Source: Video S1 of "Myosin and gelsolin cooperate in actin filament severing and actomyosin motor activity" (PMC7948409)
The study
The authors use purified proteins in an in vitro motility assay, where actin filaments are propelled by heavy meromyosin (HMM, a myosin II motor fragment) adsorbed to a glass surface, to examine how the actin-binding protein gelsolin affects filaments and their motion. There are no cells.

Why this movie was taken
It is a control experiment to see where gelsolin is during the motility assay at low calcium (pCa 8.2). Rabbit muscle actin filaments carry Alexa-488 phalloidin (green, label "Actin"); recombinant human gelsolin, 5 nM, carries Alexa-647 (red, label "Gelsolin"; about 0.67 dye per molecule). HMM was applied at 342.8 nM; the solution contains 1 mM MgATP; 23 °C. Single-view TIRF microscopy, recorded at 20 frames per second, background-subtracted. The channels are sequential, not simultaneous: actin is filmed first, then the filter is changed (about 1 s delay) and gelsolin is filmed in the same field. The printed clock, in seconds, runs from 0.000 to 8.424. Yellow rectangles were drawn by the authors to mark selected regions. Scale bar probably 5 µm, as in the matching figure.

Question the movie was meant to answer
Where is gelsolin found in this assay, and how do its spots behave compared with the actin filaments?

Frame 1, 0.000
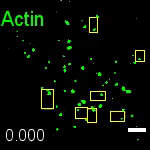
This is a motor system rebuilt from purified parts: HMM, the two-headed myosin II fragment, stuck to glass, with actin filaments held just above it. Each head binds actin, swings as it releases the products of ATP hydrolysis, then detaches when new ATP binds. Because the heads are anchored, the filament slides, pointed end leading and barbed end trailing. Gelsolin is the added player. In other work, calcium opens its six domains so that it can sever filaments and stay on as a barbed-end cap; at pCa 8.2 it should be mostly closed. The test is whether it nevertheless sits on actin and is carried along, or stays elsewhere, for instance on the surface.

At this moment only actin is reported. Phalloidin binds filamentous actin, so the scattered spots are filaments or fragments, most only about 1 µm long or less if the bar is 5 µm, and little larger than the optical blur. Such short filaments are unusual for this assay, where several micrometres is common. Gelsolin severing despite low calcium could explain them, but so could shearing during handling or breakage by HMM; one frame cannot decide. Nor can it show which filaments are sliding, or where gelsolin is.

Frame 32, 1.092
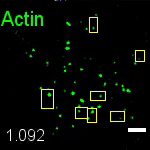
HMM is now visibly driving actin. About three quarters of the filaments creep steadily over the second, typically about 0.4 µm if the bar is 5 µm, while neighbours head in different directions, so stage drift or flow cannot explain the motion. One rod-like filament near the top of the field advances along its own long axis, as expected when heads beneath it pull in turn. Several filaments stay in place, perhaps held by inactive heads that bind actin but cannot release.

About 0.4 µm/s is slow; skeletal myosin in another assay reached about 2.9 µm/s (PMC8560993). Shortness could contribute, because few heads are in reach, but on surfaces densely coated with HMM the shortest filaments can slide as fast as the longest (PMC6494787), so drag from inactive heads or other tethers is an equal candidate.

Just below the rightmost cluster's top, an elongated actin signal resolves into two: one part slides away while the other stays put. Severing or a filament leaving a held neighbour would look alike. Above the large left box, a compact filament that had hardly moved shifts about 0.8 µm within a frame, at about 0.8 s, to lie against its neighbour, too fast for sliding, so it probably came loose and was recaptured. Gelsolin remains unseen.

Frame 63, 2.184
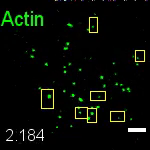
HMM keeps propelling actin at the same slow pace: mobile filaments add about another 0.4–0.5 µm, still in unrelated directions. The drive is therefore persistent, with heads along each path handing the filament on to one another. The rod-like filament near the top advances lengthwise and turns by some 15°, probably because its free leading tip fluctuates before the next head catches it and sets the new heading.

Several filaments stay put beside moving ones, which fits local holding by inactive heads. One faint filament, below and right of the large boxed one at the left, rests until about 1.9 s, then vanishes and reappears about 1.2 µm away within 0.1 s, before dimming again by 2.05 s. That is too fast for sliding here; it probably came loose, diffused and was loosely recaptured, though one filament leaving and another landing would look the same.

Above the large left box, two filaments that lay end to end run into one another, so by about 1.9 s their signals have merged into one compact spot. An elongated signal at the right becomes more clearly two-lobed, but severing and separating neighbours remain indistinguishable. There is no widespread fragmentation, and gelsolin is not yet imaged.

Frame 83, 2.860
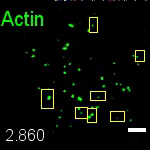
HMM continues to slide actin at about the same rate, with no sign that the motors are stalling or speeding up. The rod-like filament near the top advances lengthwise by another 0.3–0.4 µm in 0.68 s, about 0.5 µm/s, and the large boxed filament at the left creeps a similar distance on a different heading. Several neighbours barely shift.

The compact signal above that left box stretches, then shows a brighter spot and a fainter one about 0.8 µm apart. It had formed when two separate filaments ran together, so the simplest reading is that HMM is now carrying those same two apart on different headings, as filaments driven by independent patches of motors can do when their paths cross. A cut by gelsolin is not needed to explain it. The two-lobed signal at the right stays joined, so a completed cut there is not supported either.

Below the left box, the faint filament that had jumped to a new site brightens there from about 2.6 s, probably because it settled closer to the surface, where TIRF excitation is stronger. Gelsolin's location is still untested.

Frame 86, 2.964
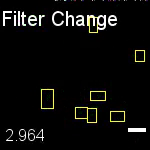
HMM is presumably still sliding actin, but the filaments are now out of view because the filter is being changed. All of them fade in place within about 0.1 s, unevenly across the field, as expected of a filter leaving the light path. Depolymerisation or release from HMM would not remove every filament at once, and phalloidin stabilises actin against disassembly.

The blind gap matters for the next test. At about 0.4 µm/s, a mobile filament could move roughly 0.4 µm during a 1 s change, so its last position will be only an approximate guide, whereas held filaments should stay put. Gelsolin capping a sliding filament should travel at a similar speed on its trailing barbed end; gelsolin stuck to the glass should stay still. Gelsolin on a held filament would also be still, so immobility alone will not prove surface binding. With 0.67 dye per molecule, perhaps half the gelsolin is unlabelled, so a missing spot will not prove a bare filament.

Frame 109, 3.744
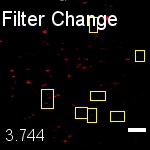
Part of the gelsolin is now visible, held in discrete places close to the glass. The first spots show at about 3.59 s and about 40 can be made out by now, but only over the left and middle of the field; the right-hand part, and nearly all the boxes, are still dark because the new filter is only partly in place. This is detection beginning, not gelsolin arriving. Free gelsolin would diffuse several micrometres in 0.1 s and blur into haze, whereas the brighter spots reappear in the same places from 3.64 to 3.74 s. Something must be holding them: actin, HMM or the surface. Their unequal brightness cannot yet be read as numbers of molecules, since the light still depends on where the filter is.

Binding to actin is not yet shown. A filament at 0.4 µm/s would move only 0.04 µm in this 0.1 s, so stillness cannot separate carried gelsolin from surface-stuck gelsolin. The left box holds faint gelsolin where actin was last seen, but the near-empty boxes elsewhere say nothing yet. The faint actin trace left in the boxes is frozen, probably video residue, and does not show held filaments.

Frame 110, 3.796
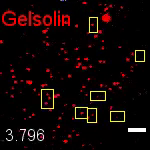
Most gelsolin is now in view, as roughly a hundred compact spots held near the glass. Those seen at 3.744 s brighten in place while fainter ones emerge, so this is the filter nearing its final position rather than gelsolin binding within 0.05 s. The right-hand side of the field is still dim, so gelsolin there, including in the rightmost box, cannot yet be judged. Elsewhere the unequal brightness suggests one to several labelled molecules per spot; the very large one near the top is probably an aggregate.

The left box, the top box and the two adjoining lower boxes each hold a clear spot, and the central-right and lower-right boxes hold faint ones. This fits gelsolin on some of the selected filaments, but with spots this dense, chance overlap with surface-bound gelsolin remains possible. If 5 nM gelsolin is still in solution, a 1 µm layer over this field would contain about 5,000 molecules, so the held fraction is small. Sustained sliding at about 0.4 µm/s is the next test.

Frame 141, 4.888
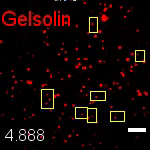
Most gelsolin is held in place, while a small subset is apparently being carried by actin that HMM is propelling. Once the filter has fully settled, at about 3.95 s, some 115 spots can be followed, and nearly all keep their positions for the next second. The exceptions lie in the boxes: gelsolin in the left, lower-right and two adjoining boxes creeps by roughly 0.4–0.6 µm, if the bar is 5 µm, close to the sliding of actin, while that in the top and central-right boxes manages only about 0.2 µm. In the rightmost box a faint spot has come into view at the edge and barely shifts. The central-right and lower-right spots move mainly one way, those in the two adjoining boxes nearly at right angles to each other, so drift cannot explain it. Gelsolin has no motor of its own, so a steady creep suggests attachment to a filament, possibly capping its trailing barbed end, though the actin cannot be seen and the shifts are barely larger than the optical blur.

The stationary majority is probably stuck to the glass or the HMM layer, or else sits on held filaments. In the left box, only the middle of three spots clearly shifts.

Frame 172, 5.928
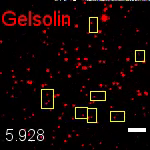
HMM is still apparently propelling actin that carries a small share of the gelsolin. The gelsolin in the top and central-right boxes, and the middle spot of the left box, each advance another 0.4–0.6 µm in 1.04 s, gradually and on different headings. In the rightmost box a faint spot, flickering on the way, also moves about 0.6 µm. The lower boxed spots shift between about 0.1 and 0.4 µm. Continued travel at roughly actin's speed strengthens attachment to sliding filaments over random wandering, since gelsolin has no motor. The spots alone cannot show whether it caps a barbed end or binds along a filament's side.

Most gelsolin again stays put. A bright spot beside the rightmost box disappears abruptly at about 5.7 s, through either detachment or dye bleaching. Others only dim and return in the same place: one between the left box and the bottom of the field drops to about a third at 5.2 s and is bright again by 5.928 s. Recovery at one site fits dye blinking on a molecule that never left better than a departure and a fresh landing. The left box's two outer spots remain fixed while its middle one moves between them, so binding to glass or HMM, or to stalled actin, persists beside sliding.

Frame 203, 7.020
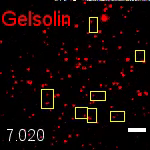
HMM still appears to be hauling a few gelsolin molecules on actin it slides, and one of them now runs up against a stationary one. In the left box, the middle gelsolin travels about 0.6 µm, keeping its approach toward the fixed lower spot until the two can barely be told apart from about 6.66 s. Their combined brightness is expected from overlap within the optical blur, so it shows neither binding between them nor a stalled filament. If it is riding actin, it should emerge on the other side. The right adjoining gelsolin likewise closes on a fixed spot at the two boxes' shared edge.

Gelsolin in the top, central-right, rightmost and left adjoining boxes advances another 0.4–0.6 µm on differing headings, while the lower-right one manages only about 0.2–0.3 µm. Three seconds of continued creep makes random wandering a poor explanation.

Most gelsolin stays fixed, with slow exchange: new spots appear between the top and rightmost boxes, and another just below the rightmost box is lost. Landing and detachment are likely, though blinking and bleaching could contribute.

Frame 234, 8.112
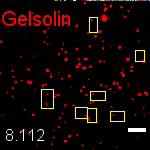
HMM is still apparently carrying a minority of gelsolin on sliding actin, and the moving gelsolin in the left box now passes its stationary neighbour. Their merged signal, first elongated across the box, becomes compact by about 7.6 s, then stretches along it: one lobe lies where the fixed spot has always been, the other nearly 0.5 µm beyond it in the direction of travel, while nothing remains on the approach side. The fixed upper spot stays put. This favours passage over a permanent stall, although the two still overlap.

Gelsolin in the other boxes creeps about 0.3–0.5 µm, now including the lower-right spot, which had lagged. The central-right one has turned from its earlier path, probably as HMM steers its hidden filament. In the right adjoining box the traveller can no longer be told from a fixed spot at the shared edge, and the one from the left adjoining box is nearing the same place.

Most gelsolin remains immobile, consistent with binding to glass, HMM or held actin. The two spots that had appeared between the top and rightmost boxes are gone again after about 0.8 s each, as expected of brief surface visits, though blinking could mimic them. Another is lost just below the left box. Clear losses slightly outnumber arrivals; bleaching probably contributes, so fewer spots need not mean less bound gelsolin.

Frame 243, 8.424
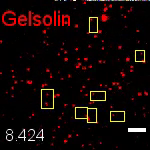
HMM is probably still carrying the few mobile gelsolins, but 0.31 s is too short to add much: at about 0.4 µm/s, actin would slide only some 0.12 µm, less than the optical blur. Gelsolin in the boxes accordingly shows little or no clear shift, and the stationary majority keeps its places. In the left box, the lower pair remains joined: a fainter lobe stays at the stationary spot's original site and a brighter one sits about 0.5 µm past it. That arrangement is what passage predicts; an exchange of places, with the traveller stopping exactly where the fixed one had been, is possible but less likely.

A few faint spots fade or appear. One beside the bright spot below the left box brightens again at the very end, at a site where it had been seen before, so dye blinking explains it better than a new arrival.

Overall, the movie supports two gelsolin populations at low calcium: most immobile, probably on glass or HMM though possibly on held actin, and a few moving at actin-like speed. It does not show severing or barbed-end capping, because actin and gelsolin were never imaged together.

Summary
Surface-bound HMM heads hydrolyse ATP and pull actin filaments over the glass; gelsolin has no motor, so it can travel steadily only on something that slides. From 0 to 2.860 s, about four fifths of the 41 filaments that can be followed throughout move on unrelated headings at about 0.4 µm/s (range about 0.2–0.5, assuming a 5 µm bar); the rest barely shift, and widespread fragmentation is absent. Two signals that seemed to split could be neighbouring filaments separating; one formed when two filaments ran together. Actin detection ends at about 2.9 s with the filter change; gelsolin is first detected at about 3.6 s and fully by about 3.95 s. Of some 115–120 gelsolin spots, nearly all stay fixed to 8.424 s, several blinking or coming and going, while one spot in each of the seven boxes creeps at about 0.2–0.5 µm/s.

Comparing the channels supports attachment to actin. In six of the seven boxes, gelsolin is first seen within about 0.5 µm of actin's last position and then broadly continues that filament's path, curving in some. In the rightmost box gelsolin also travels, about 1.3 µm, but on a different heading from the last actin there, so its handover is unclear. About nine tenths of the spots lie more than 0.5 µm from any detected actin, favouring adsorption to glass or HMM.

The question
The movie answers partly, but well. Gelsolin occurs in two populations: most is immobile near the surface, typically creeping only about 0.01 µm/s, and a minority moves much like actin. A position picked at random lies within 0.5 µm of a gelsolin spot less than a tenth of the time, so the match in the boxes is unlikely to be chance, and continued movement strengthens it. Attachment to sliding filaments is therefore the best explanation, even at low calcium. It is not general, however: outside the boxes, where 23 sliding filaments were followed, gelsolin lies on their expected paths no more often than chance, and no steadily moving gelsolin was found. Dark gelsolin could account for part of this, since perhaps half is unlabelled. It remains an inference: the channels are sequential and the boxes were selected by the authors. Barbed-end capping, side binding and severing cannot be told apart.

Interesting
Moving gelsolin is as bright as, or dimmer than, the typical fixed spot. One molecule per filament, as a cap would be, could explain this, with clusters on the surface. Confidence is low to moderate, because motion also blurs a spot; count bleaching steps and image both colours simultaneously to locate gelsolin along longer filaments.

Actin is unusually short and slow here. Earlier gelsolin severing could shorten filaments, but shearing could too, and HMM itself breaks filaments in such assays (PMC4995457). Shortness may not explain the speed: on surfaces densely coated with HMM the shortest filaments can slide as fast as the longest (PMC6494787), so inactive heads or gelsolin acting as a tether deserve testing. The observation is fairly secure, the cause is not; compare filament lengths and length-matched speeds with and without gelsolin, before and after adding ATP.

In the left box, mobile gelsolin meets a stationary one at about 6.7 s and by 8.1 s lies about 0.5 µm beyond it. If so, surface gelsolin need not trap passing actin, perhaps because it is closed or wrongly oriented. Confidence is moderate that it passed, low for the reason, since this is one encounter and the pair never fully separates; track many encounters in two colours, vary calcium, and test surfaces carrying gelsolin without HMM.

